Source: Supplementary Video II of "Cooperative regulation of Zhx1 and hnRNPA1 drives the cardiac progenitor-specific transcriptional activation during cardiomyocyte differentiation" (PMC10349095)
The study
The authors differentiate embryonic stem cells into cardiomyocytes in culture, through mesoderm and cardiac progenitor stages, and change the level of Zhx1 to test what it does in this process.

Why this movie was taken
Videos I and II are cited together where mouse 46C control cells are compared with Zhx1-knockout cells (CRISPR/Cas9) after directed cardiomyocyte differentiation. The caption does not say which is which; by order, this is probably the Zhx1 knockout, but that is unsure. The culture is probably at about day 8, when the cells are assayed: embryoid bodies were dissociated and the cells plated on gelatin for the last 4 days. The movie is a single panel that looks like transmitted light, with no visible fluorescent marker, label, clock or scale bar. It has 334 frames; the frame interval, real duration and magnification are not given.

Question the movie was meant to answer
Does any part of the differentiated culture contract, and if so where, how strongly and how regularly?

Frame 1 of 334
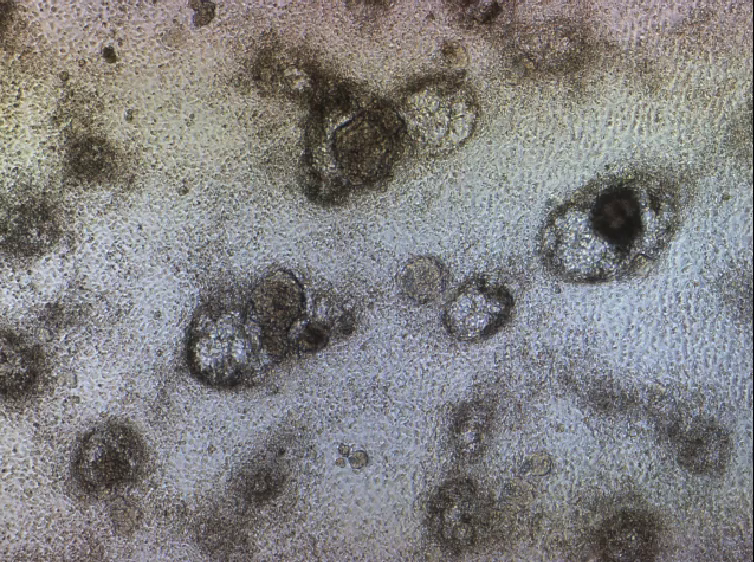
The culture is a sheet of differentiating mouse embryonic stem cell derivatives, in which cells that passed through mesoderm and cardiac progenitor stages may have become cardiomyocytes. The plated cells have spread into a nearly continuous, finely granular layer. Scattered over it are mounds too thick for much light to pass, probably embryoid-body remnants or regrown multilayered aggregates. Several carry clear, thin-walled domes that are probably fluid-filled cysts, of the kind epithelium forms in other embryoid body cultures by pumping ions and water inward. One cyst holds a very dense core, perhaps compacted or dying cells. Mixed tissue like this is expected, since directed differentiation rarely yields only heart cells.

In working cardiomyocytes, spontaneous depolarisation lets calcium in through L-type channels, ryanodine receptors release more from the sarcoplasmic reticulum, and sarcomeres shorten; gap junctions spread the beat, so a coupled patch twitches together and tugs its neighbours. The movie asks whether cells that are probably Zhx1-null reach that stage. Nothing here marks cardiac identity, and one still frame cannot reveal beating. For now the culture is dense, attached and structurally varied, with contractile function unknown; rhythmic, recoiling displacement of a mound, cyst wall or patch of sheet would be the evidence.

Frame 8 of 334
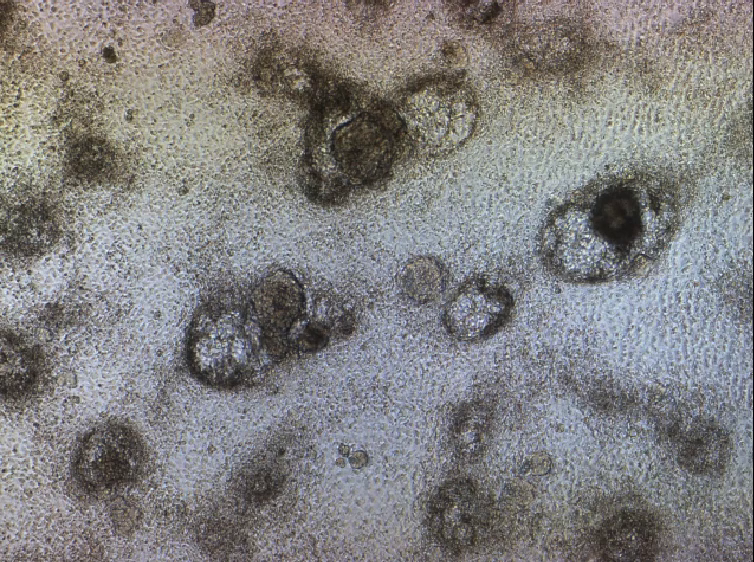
The mound in the largest cluster probably contracts at the end of this interval. It rests through frame 7; at frame 8 its edges shift inward together and it becomes slightly darker, as tissue would when it shortens and thickens. The side of the adjoining cyst nearest the mound follows very slightly, which suggests a mechanical pull. The cyst with the dense core, the round neighbour of the small cyst and the sheet keep their positions, so stage drift or a focus change is an unlikely cause.

A second cluster, a rounded mound and a smaller lobe set against a large clear cyst, also begins to shift at frame 8. The two clusters are separated by still sheet, so two groups of cells may be active on their own.

A sudden, local tightening fits coupled cardiomyocytes that release calcium and shorten together; growth or slow cyst filling would not appear in one step. Recoil and repeats are still needed before this can be called beating.

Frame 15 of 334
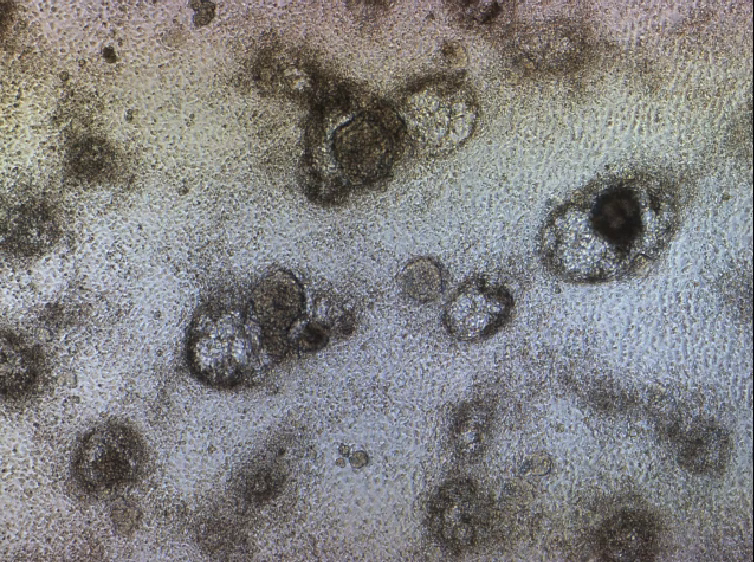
The mound in the largest cluster relaxes, and other aggregates contract in turn. The mound springs back at frame 12, so the tightening of frame 8 is reversible and brief, as a twitch would be. In the second cluster the rounded mound and its lobe reach their strongest shift at frame 12 and return at frame 15. At frame 15 the round neighbour of the small cyst tightens toward its own centre and darkens.

Three aggregates therefore move at three different moments, while the sheet between them stays still. A shared cause such as vibration, focus or image compression would act on them together, so separate groups of contractile cells are more likely. Cardiomyocytes with their own pacemakers fit best: calcium enters and is released, sarcomeres shorten, and SERCA and the sodium-calcium exchanger then clear the calcium. The movie shows neither calcium nor sarcomeres, so another spontaneously contractile cell type remains possible. The dense core does not yet show a clear beat.

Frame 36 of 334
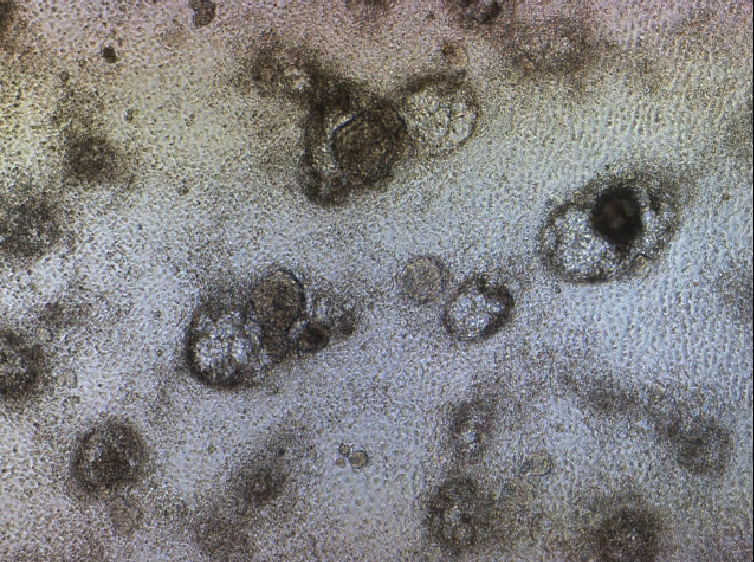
The round neighbour of the small cyst relaxes at frame 20, completing a contraction that began at frame 15, and the dense core in the other cyst now moves. At frame 20 the core shifts bodily away from one wall of its cyst, and it is back by frame 28. The picture is nearly frozen between those frames, so the core's beat may have been shorter than it looks.

The core does not darken, so either its own cells contract while it rocks on its attachment, or contractile tissue at its base pulls it. In both cases it is joined to living, active tissue and is not simply an inert mass of debris.

The mounds of the largest and second clusters rest throughout, and from about frame 28 all the large active aggregates are quiet. Four aggregates have each moved and recoiled once, at different times. The sheet hardly moves, so little force leaves each one. Cardiomyocytes waiting for pacemaker depolarisation would look like this; repeats are needed to show rhythm.

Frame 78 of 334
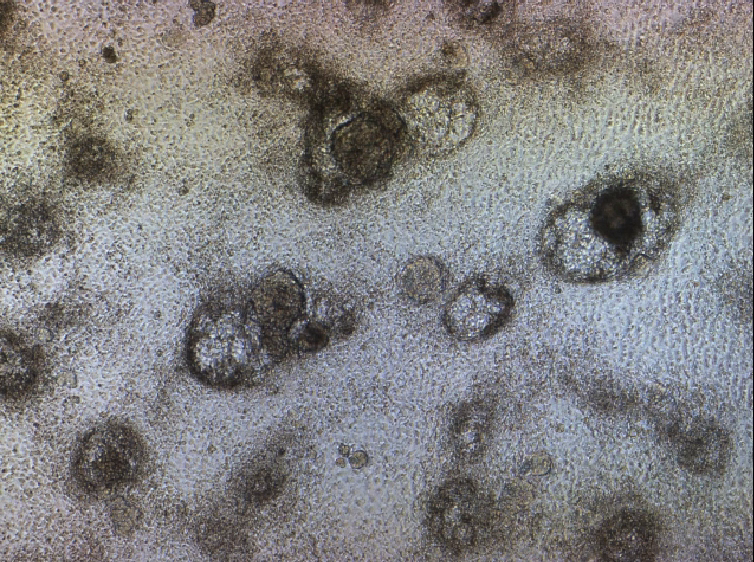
The aggregates now repeat their contractions, so the culture is beating in several separate places. The mound in the largest cluster tightens from frame 42, most strongly at frame 46, relaxes at frame 49, and contracts again at frame 76. Its three onsets so far, at frames 8, 42 and 76, are 34 frames apart, as expected of a steady pacemaker.

The other groups keep their own time. The second cluster contracts at frames 42 to 49 and again at 67 to 76. The round neighbour of the small cyst tightens from frame 49 and relaxes at frame 59, just as the dense core shifts; the core returns at frame 63. A small mound near the edge of the field twitches at frames 54 to 59.

Repeated, reversible shortening at separate rates is what isolated groups of cardiomyocytes would produce, each depolarising spontaneously and coupled by gap junctions within itself but not visibly to the rest. The sheet between them stays still. No marker confirms the cell type.

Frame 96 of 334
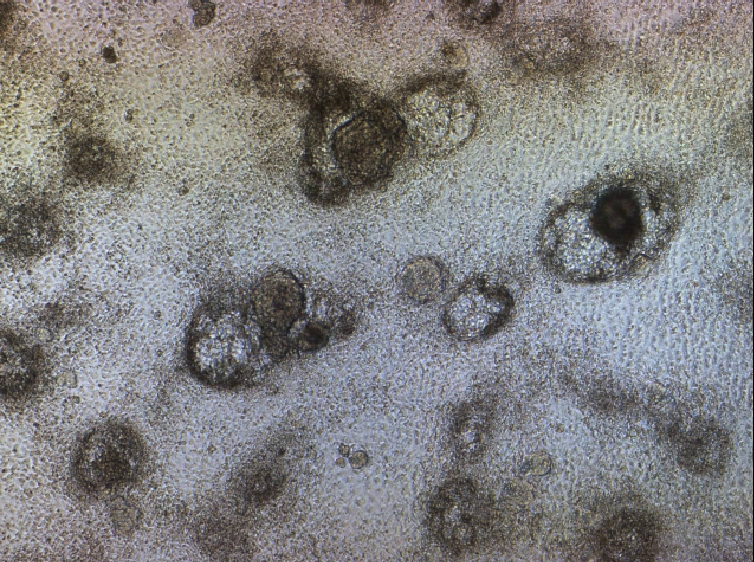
The mound in the largest cluster relaxes at frame 80, about four frames after it contracted, and then rests through frame 96. The picture refreshes only about every four frames, so this is one or two images of a twitch and the true duration is not resolved. In cardiomyocytes, relaxation follows when SERCA pumps calcium back into the sarcoplasmic reticulum and the sodium-calcium exchanger removes the rest; stretched titin and matrix then pull the tissue open. That is probably what happens here, though the movie does not show it.

Other aggregates beat while this one rests. The round neighbour of the small cyst tightens from frame 84, most strongly at frame 89, and relaxes at frame 93. At frame 93 the second cluster and the dense core begin to move.

The neighbour's onsets, at frames 15, 49 and 84, are about 34 to 35 frames apart, close to the mound's interval but out of step with it. The two groups therefore appear to have separate pacemakers rather than to share a beat travelling through the sheet.

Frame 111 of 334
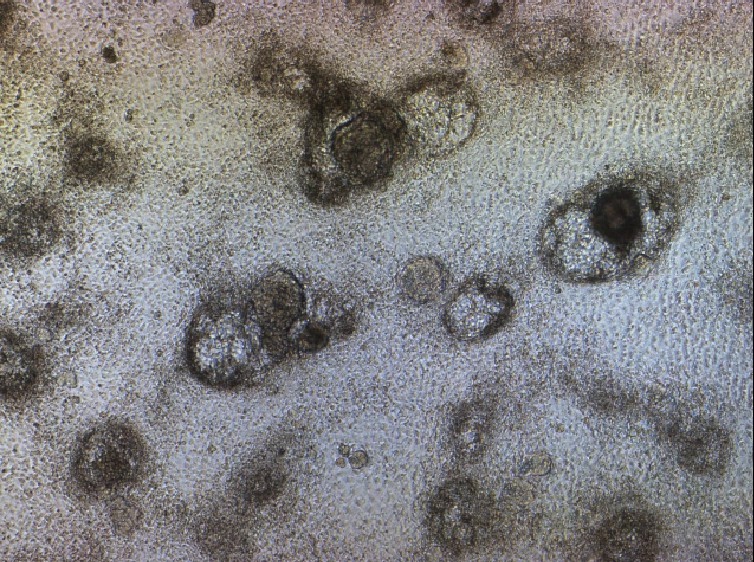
The mound in the largest cluster contracts again, beginning at frame 106 and strongest at frame 110, and it is still shortened at frame 111. This onset comes 30 frames after the last, following two intervals of 34. The pacemaker is therefore slow and fairly regular, although the picture refreshes only about every four frames and small differences in interval cannot be trusted.

The second cluster and the dense core, which began to move at frame 93, have both returned by frame 102, so the core is at rest when the mound contracts. The small mound near the edge of the field twitches at frames 102 to 106. The round neighbour of the small cyst rests throughout.

The activity thus passes from one aggregate to another in no fixed order, as expected if each contains its own cardiomyocyte pacemaker and the tissue between them does not carry the beat. In the second cluster the large cyst beside the mound is tugged slightly with each contraction, but the open sheet is not.

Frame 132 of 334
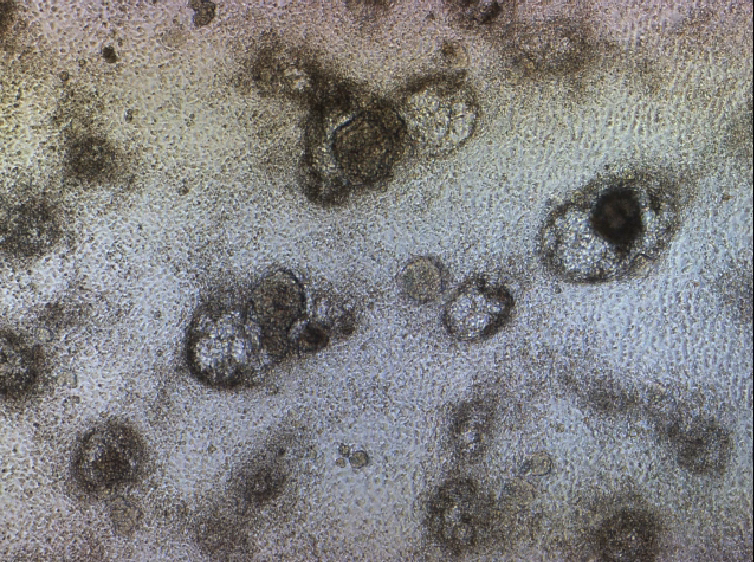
The mound in the largest cluster relaxes at frame 115, confirming the contraction that began at frame 106, and then rests through frame 132. The recoil is coherent across the mound, and the distant dense core does not move with it, so this is a local mechanical event.

The second cluster contracts from frame 119 and the small mound near the field's edge from frame 123; both have relaxed largely or partly by frame 132. The picture is almost frozen between about frames 124 and 131, so these long-looking contractions may have been brief.

At frame 132 the round neighbour of the small cyst and the dense core start to move together. They did not start together at their earlier beats, so this is probably coincidence, helped by the frozen picture, rather than a shared pacemaker. The neighbour has rested for 48 frames instead of about 35, so its rhythm is less steady than the mound's. In clusters of mouse heart muscle cells studied elsewhere, beat intervals also vary, sometimes more than in single cells [PMC8178324].

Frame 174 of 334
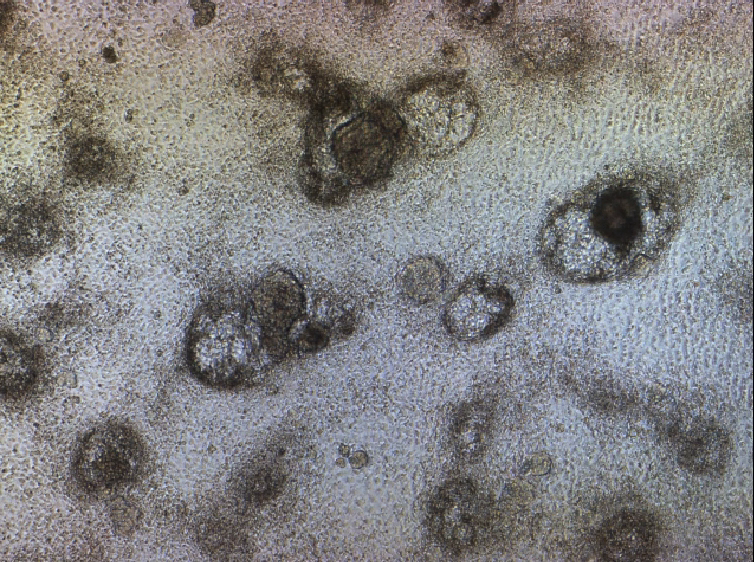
The mound in the largest cluster contracts twice in this interval, at frames 145 to 149 and again from frame 172, and it is still shortened at frame 174. Its edges draw toward its centre and it darkens by about 3 percent, as tissue does when it bunches and thickens. The onsets fall 39 and then 27 frames after the ones before, around an average near 33, so the pacemaker is rhythmic but not strict.

The other groups keep beating out of step. The round neighbour and the dense core relax by frame 141. The second cluster shifts from frame 149, most strongly at frame 154, and relaxes at frame 158; the small mound near the field's edge contracts at frames 154 to 158 and again from frame 172. The core beats once more at frames 165 to 172.

Gap junctions probably join the cells inside each aggregate, since each moves as a unit, but no beat visibly passes between aggregates. The second cluster has beaten more often than the mound, again pointing to separate pacemakers.

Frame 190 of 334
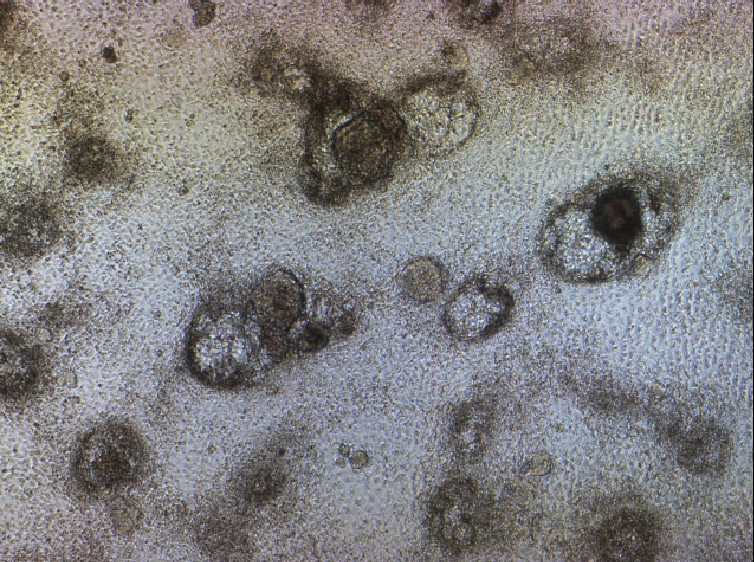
The mound in the largest cluster relaxes in two visible steps, partly at frame 177 and fully at frame 186. The picture is almost frozen from about frame 178 to 185, so the slow-looking recoil probably reflects missing images rather than slow calcium clearance.

The same gap affects the second cluster, which reaches its strongest shift at frame 177 and has returned at frame 186. The small mound near the field's edge relaxes mainly at frame 177. At frame 186 the round neighbour of the small cyst contracts and stays tightened through frame 190; it had rested for 54 frames since its last onset, its longest pause so far. The dense core stays at rest.

Each aggregate shortens and recoils repeatedly on its own schedule, which fits separate groups of cardiomyocytes, though no marker excludes smooth-muscle-like cells. The force stays local: movement fades within less than a mound's width of the contracting tissue. If this is the knockout, losing Zhx1 has not abolished contraction.

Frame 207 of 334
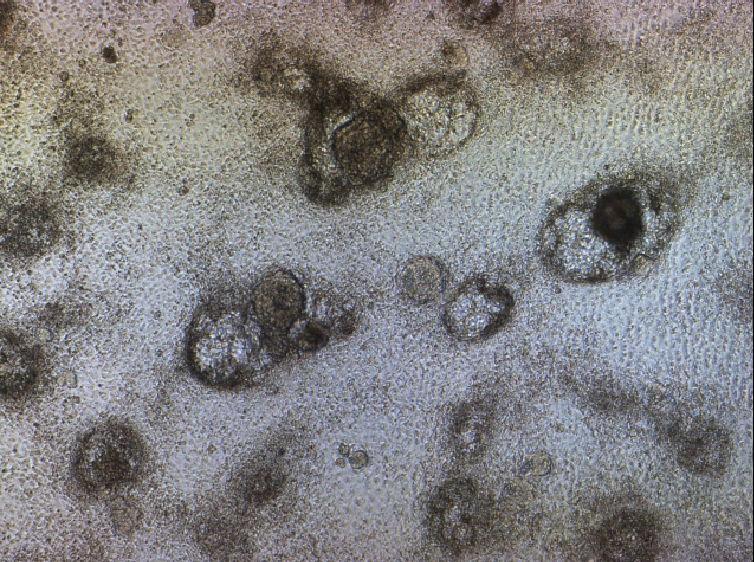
The culture goes through a quiet spell, in which most of the beating aggregates are between contractions. The round neighbour of the small cyst relaxes in steps at frames 191 and 195. The mounds of the largest and second clusters, the dense core and the small mound near the field's edge then rest until frame 207, when the second cluster begins to tighten and the dense core shifts again.

The mound in the largest cluster stays relaxed for the whole interval. Its last onset was at frame 172, so a rest of 35 frames is within its usual range and is not a missed beat; its cells are probably still depolarising toward threshold. The core's new beat comes 42 frames after its last and the second cluster's 35 frames after its last movement began, both a little late.

The shared quiet is probably chance overlap among unsynchronised pacemakers, since the aggregates entered it at different times. No part of the open sheet fills the pause with a beat of its own.

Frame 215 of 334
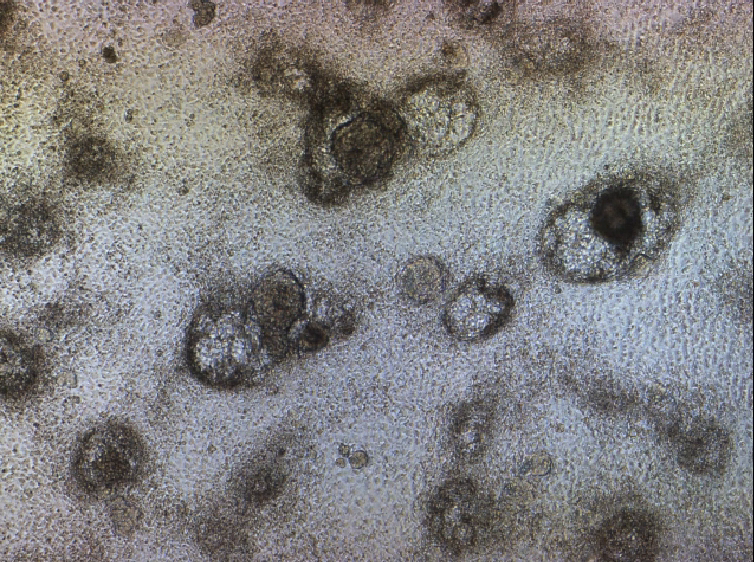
The mound in the largest cluster contracts again at frame 212 and stays shortened through frame 215. It rests through frame 211, and then its edges move inward together within one refresh of the picture, by about a hundredth of its width. That is a small but coherent shortening, as expected when gap-junction-coupled cardiomyocytes fire almost together. The onset comes 40 frames after the last. Intervals so far run from 27 to 40 frames with an average of 34, so the group has a slow and moderately regular pacemaker.

The dense core, which shifted at frame 207, returns at frame 212 just as the mound shortens, and the second cluster is relaxing over the same frames. The opposite timing of core and mound argues against vibration or a change across the whole image.

The side of the adjoining cyst closest to the mound is pulled very slightly, while the round neighbour, the small cyst and the sheet do not follow. The contraction therefore remains local to its cluster.

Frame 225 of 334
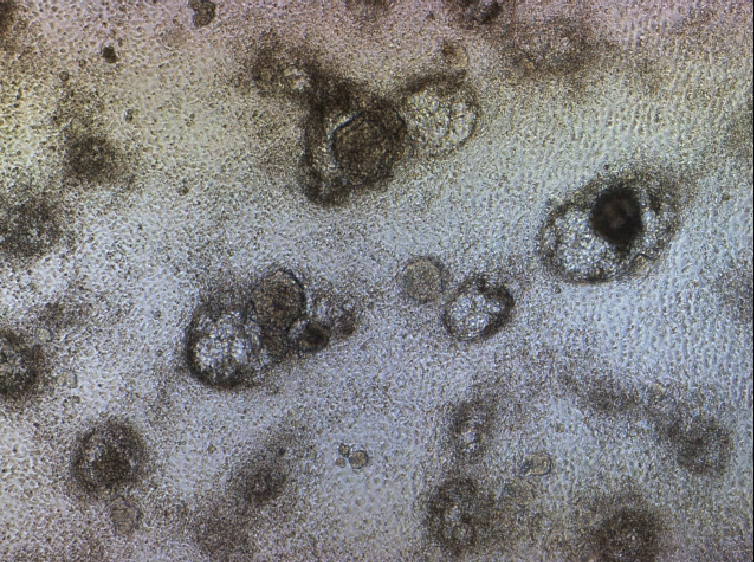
The mound in the largest cluster relaxes at frame 216, completing the contraction that began at frame 212, and then rests through frame 225. It was shortened for about four frames, which is a single refresh of the picture, so the twitch is short compared with the rest between beats but its exact duration is not resolved. A brief shared calcium rise, followed by a long wait for the pacemaker to reach threshold, would give this pattern.

The second cluster has also relaxed by frame 216. At frame 225 the round neighbour of the small cyst contracts, 39 frames after its last onset, and the small mound near the field's edge contracts at the same moment after a rest of about 50 frames. These two rarely start together, so the match is probably chance.

The neighbour's interior darkens clearly as its outline draws inward, the plainest sign here that tissue thickens as it shortens. The small cyst beside it is tugged only faintly, and the sheet farther away stays still.

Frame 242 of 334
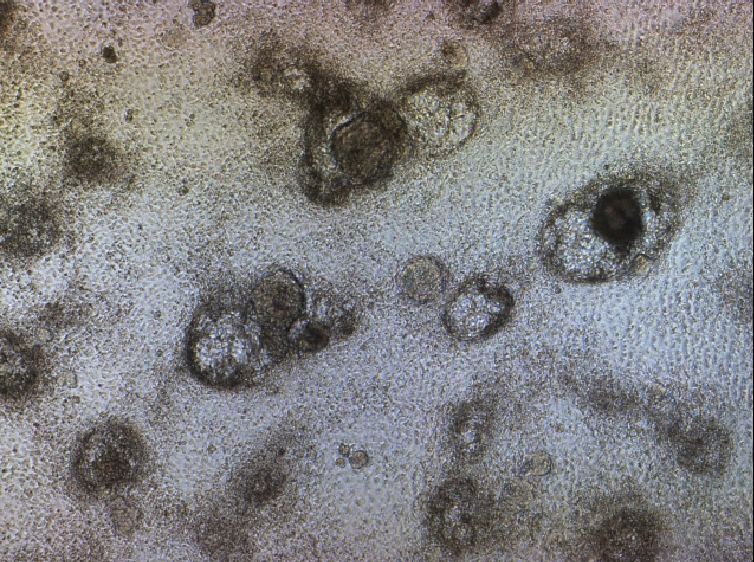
The mound in the largest cluster starts another contraction at frame 242, 30 frames after the last, so its rhythm continues with intervals that vary by several frames around 33 to 34. A slow pacemaker with somewhat unstable diastolic depolarisation would give this, although images about four frames apart add to the apparent variation.

Before that, other aggregates finish or run through their own beats. The round neighbour of the small cyst relaxes in steps at frames 229 and 233, and the small mound near the field's edge at frame 229. The second cluster contracts at frame 233 and has relaxed by frame 242; it beats at about 26-frame intervals here, faster than the mound.

At frame 242 the dense core shifts at the same step as the mound. Earlier the core moved about 12 to 26 frames after the mound, and then 5 frames before it at frames 207 and 212. Two groups with slightly different rates could drift into step like this without any link between them; the sheet separating them does not move.

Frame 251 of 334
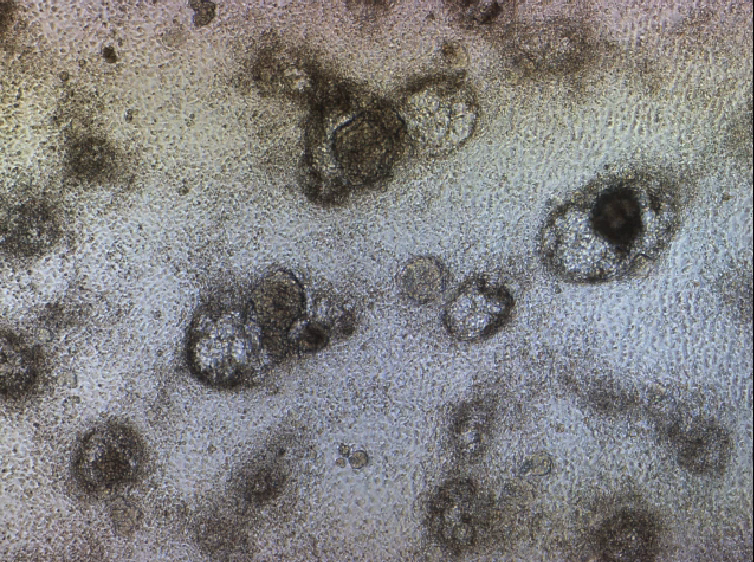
The mound in the largest cluster relaxes mostly at frame 246, and the dense core returns at the same step. The contraction again lasted about one refresh of the picture, much as after frame 212, so the cells probably run a similar cycle of calcium release and clearance each time even though the rests between beats vary.

As these two relax, the small mound near the field's edge contracts at frame 246 and is released by frame 251. The second cluster and the round neighbour of the small cyst are at rest, and the sheet does not move.

At frame 251 the fine texture of the whole field changes at once. Unlike the beats, this affects still and active tissue alike and is a refresh of the video coding, so it says nothing about the cells. The difference helps to define the real contractions: they are confined to one aggregate at a time or to a few separate ones, they draw tissue inward, and they recoil.

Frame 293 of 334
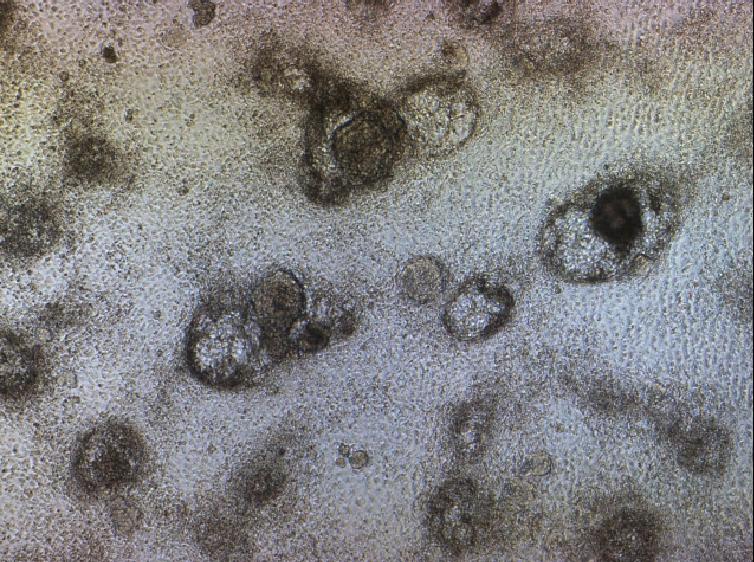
The mound in the largest cluster contracts once in this interval, from frame 272 to 281, so its pacemaker did not pause: this onset comes 30 frames after the last. The shortening builds over two refreshes of the picture and is released in one.

The dense core shifts at frame 272 and returns at 281, in step with the mound for a second beat. That could be two similar rhythms passing through the same phase, or a link through tissue that conducts without visibly moving; two shared beats cannot decide.

The second cluster contracts at frames 259 to 268 and starts to move again at frame 290. The round neighbour of the small cyst begins to tighten at frame 264, is strongest at 268 and relaxes at 272, and the small mound near the field's edge gives a weak twitch around frames 272 to 279. The picture is almost frozen from about frame 282 to 289, so a short beat there could be lost. Every aggregate returns to its resting shape, with no lasting tightening or tissue loss.

